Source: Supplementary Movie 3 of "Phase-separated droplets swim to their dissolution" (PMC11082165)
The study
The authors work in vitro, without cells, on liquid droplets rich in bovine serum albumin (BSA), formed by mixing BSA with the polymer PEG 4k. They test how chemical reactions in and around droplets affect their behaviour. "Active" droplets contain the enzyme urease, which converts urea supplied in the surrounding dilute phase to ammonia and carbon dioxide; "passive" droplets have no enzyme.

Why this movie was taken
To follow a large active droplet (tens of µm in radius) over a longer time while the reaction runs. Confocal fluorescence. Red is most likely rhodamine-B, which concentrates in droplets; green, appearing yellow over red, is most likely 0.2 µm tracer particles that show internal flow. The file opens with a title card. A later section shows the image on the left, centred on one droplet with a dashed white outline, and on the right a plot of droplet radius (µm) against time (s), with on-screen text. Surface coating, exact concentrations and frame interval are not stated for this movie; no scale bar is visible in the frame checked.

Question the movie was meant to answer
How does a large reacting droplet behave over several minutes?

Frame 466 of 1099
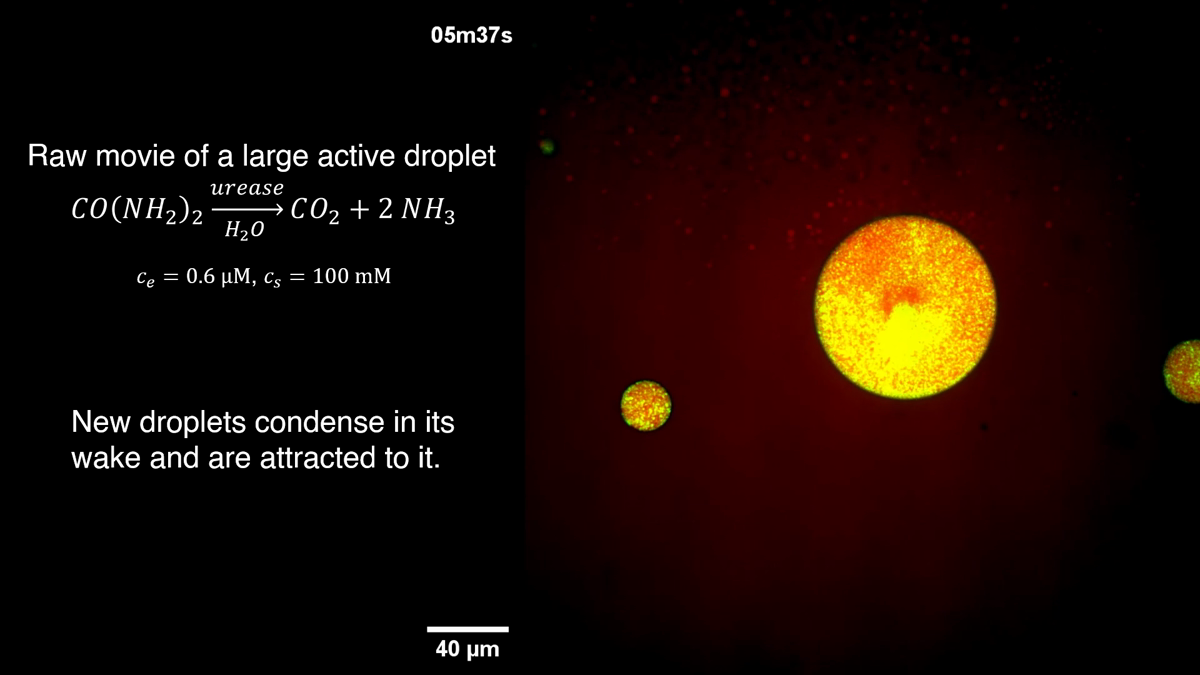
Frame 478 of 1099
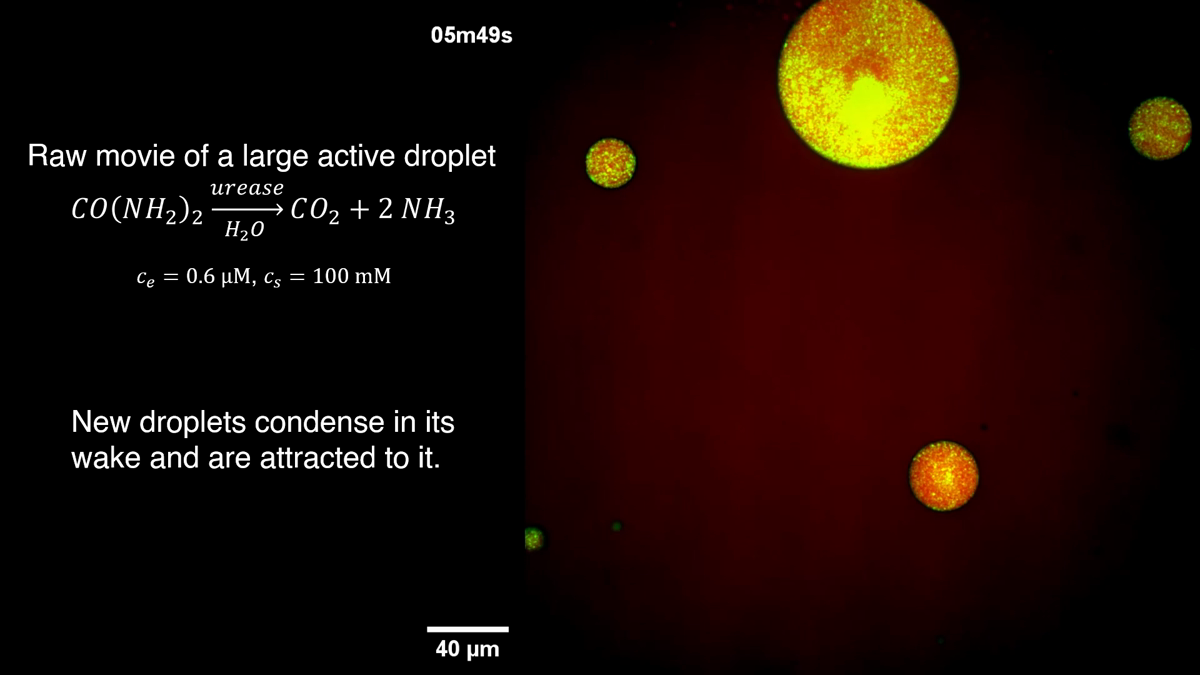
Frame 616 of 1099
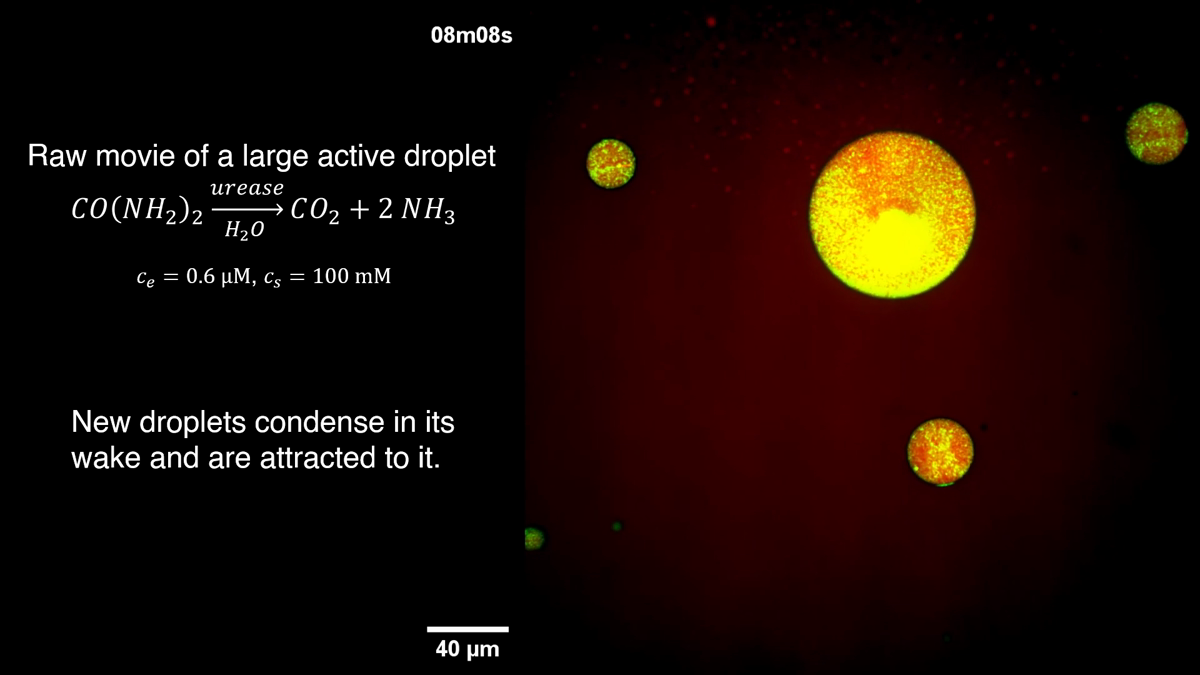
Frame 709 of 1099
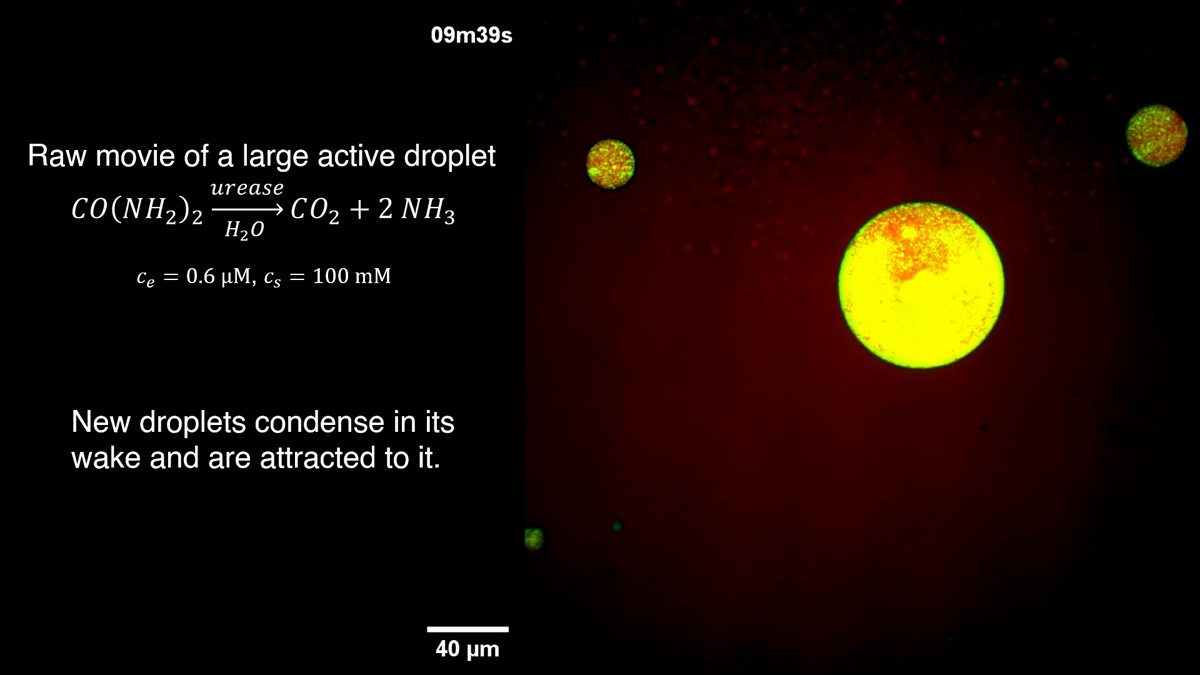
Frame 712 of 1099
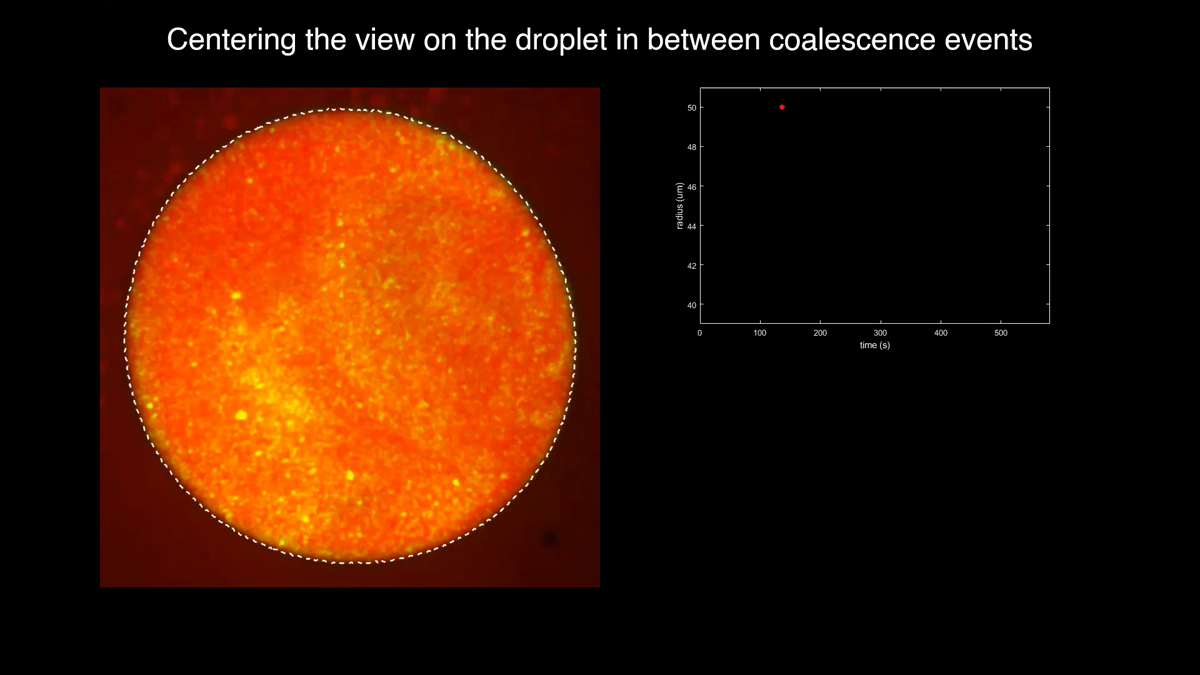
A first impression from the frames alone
Attraction looks directional: at about equal distance, only the neighbour ahead is pulled in. Around frame 597 I roughly measure centre distances of about 136 µm from the large droplet to the left, right and leading neighbours. Only the leading one (about 16 µm radius) is moving in, and it later accelerates to fusion. The right one (about 15 µm) and left one (about 12 µm) stay put through the late fusion. Simple isotropic attraction set by distance would not predict this. Inference: the product field or outside flow of a swimmer may be fore-aft asymmetric. A propulsion threshold just above 15 µm radius, or flank neighbours pinned to the glass, could look the same.

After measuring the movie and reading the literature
Side droplets feel the pull but stay put
Two droplets beside a large swimming droplet stay almost still while the one ahead is drawn in, but tracer particles show liquid inside all three streaming towards the big droplet, so the pull is not aimed forwards and the side droplets are most likely held by the surface.

The first reader saw a large reacting droplet pass between two flank neighbours and draw in only the one ahead, and asked whether its attraction is directional. The observation holds, in one episode with three neighbours. At frame 597 they lie 136, 137 and 134 µm from the swimmer's centre. The leading one accelerates to fusion, the left one does not move, and the right one slips a few micrometres and stops.

Pinning could not be tested directly: the contact line is not visible and the coating of this movie is not stated. What can be tested is whether the still droplets feel the pull. These droplets respond to chemical gradients with a surface-driven flow, and a held droplet still circulates. Correlating tracer patterns shows liquid in the cores of all three streaming towards the swimmer; shuffled frames show nothing. Inward flow was present in 6 of 6 neighbours in this movie and 4 of 4 measurable ones in Movie S1.

Across the six droplets, gap and size account for about 92% of the variation in flow. Bearing adds little, and with the sign opposite to a forward bias. The left droplet, at equal gap, has nearly the same flow with the swimmer approaching and receding. Two droplets well off the path were captured, at about 50 degrees here and 51-70 degrees in S1. None at or beyond 90 degrees was.

So the pull is not seen to favour the front. Why the flank droplets stay is inferred: hold by the surface, helped by small size. The evidence is untidy. Body motion per unit of internal flow ranges from 0.004 to 0.109, an 18 µm droplet stayed still in S1 while a 17 µm one moved here, and one S1 droplet barely moved despite strong flow before it was captured. Hold must vary between droplets, and size is not separated from pinning.

The paper describes this state for one coating: droplets 'develop internal flows oriented toward neighboring droplets, but remain pinned', with the flow mapped in Fig. 8 and pH halos in Figs 1f and 5. The 2021 predecessor reports the same inward flow. Neither compares bearings around a moving droplet, which is the small addition here.

One residue remains: flow lines meet some 25 µm behind the swimmer's centre, as a trail might cause. The S1 flank droplet does not show it, and droplets out of view could produce it. Overall the contrast is real but most likely ordinary pinning.

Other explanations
A. Forward-directed attraction (first reader). Predicts weaker inward flow in flank droplets at equal gap and size. Found the reverse sign, weakly, and two off-axis captures. For it: at gaps of 85-103 µm the leading droplet's body moved 0.08-0.12 µm/frame, against 0.04-0.06 for A, B and C, but A was also nearly straight ahead. Likelihood 0.04.
B. Size cut-off without pinning, near 15-17 µm radius. In S3 those that moved were R 17-22 and the still ones R 12.5-16; against, an R 18 droplet stayed still in S1. Core flow rises about as radius squared, so size matters to the drive. Likelihood as sole cause 0.12.
C. Outside flow of the swimmer carries the leading droplet. Not tested; does not account for inward through-flow in still droplets. Likelihood below 0.05.
D. Drift or tracking artefact. Still droplets hold to about a pixel; stage moves fall outside frames 481-709. Excluded.

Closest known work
PMC11082165 (source, opened): same system and same signature, inward flow in droplets that remain pinned. Differs: on the low-molecular-weight coating with stationary primaries; not compared by bearing around a moving one.
PMC8560906 (opened): urease-BSA droplets whose central flow points toward the neighbour. Same flow; no swimming. This is the nearest earlier paper.
PMC9214524 (opened): oil swimmers with repelling trails; a history-dependent field, opposite sign.
What is left as new: only that inward flow in neighbours of a moving swimmer shows no forward bias, in 6 droplets of one recording.

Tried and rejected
Directional attraction: came out against. A single depinning threshold near 1 µm/s core flow, in my first draft: dropped, since S1 right stayed slow at 1.70 µm/s. Simple scaling of flow with radius: flow per radius still varied 0.038-0.063 at gaps of 77-95 µm; radius squared fits better. Trail effect: not repeated in S1. S1 scene-3 tracer correlation failed (about 0.3) and was not used. A, B and C have flow angles skewed by 14-47 degrees, probably by one another. The chemotactic active-droplet preprint the authors cite was not found.

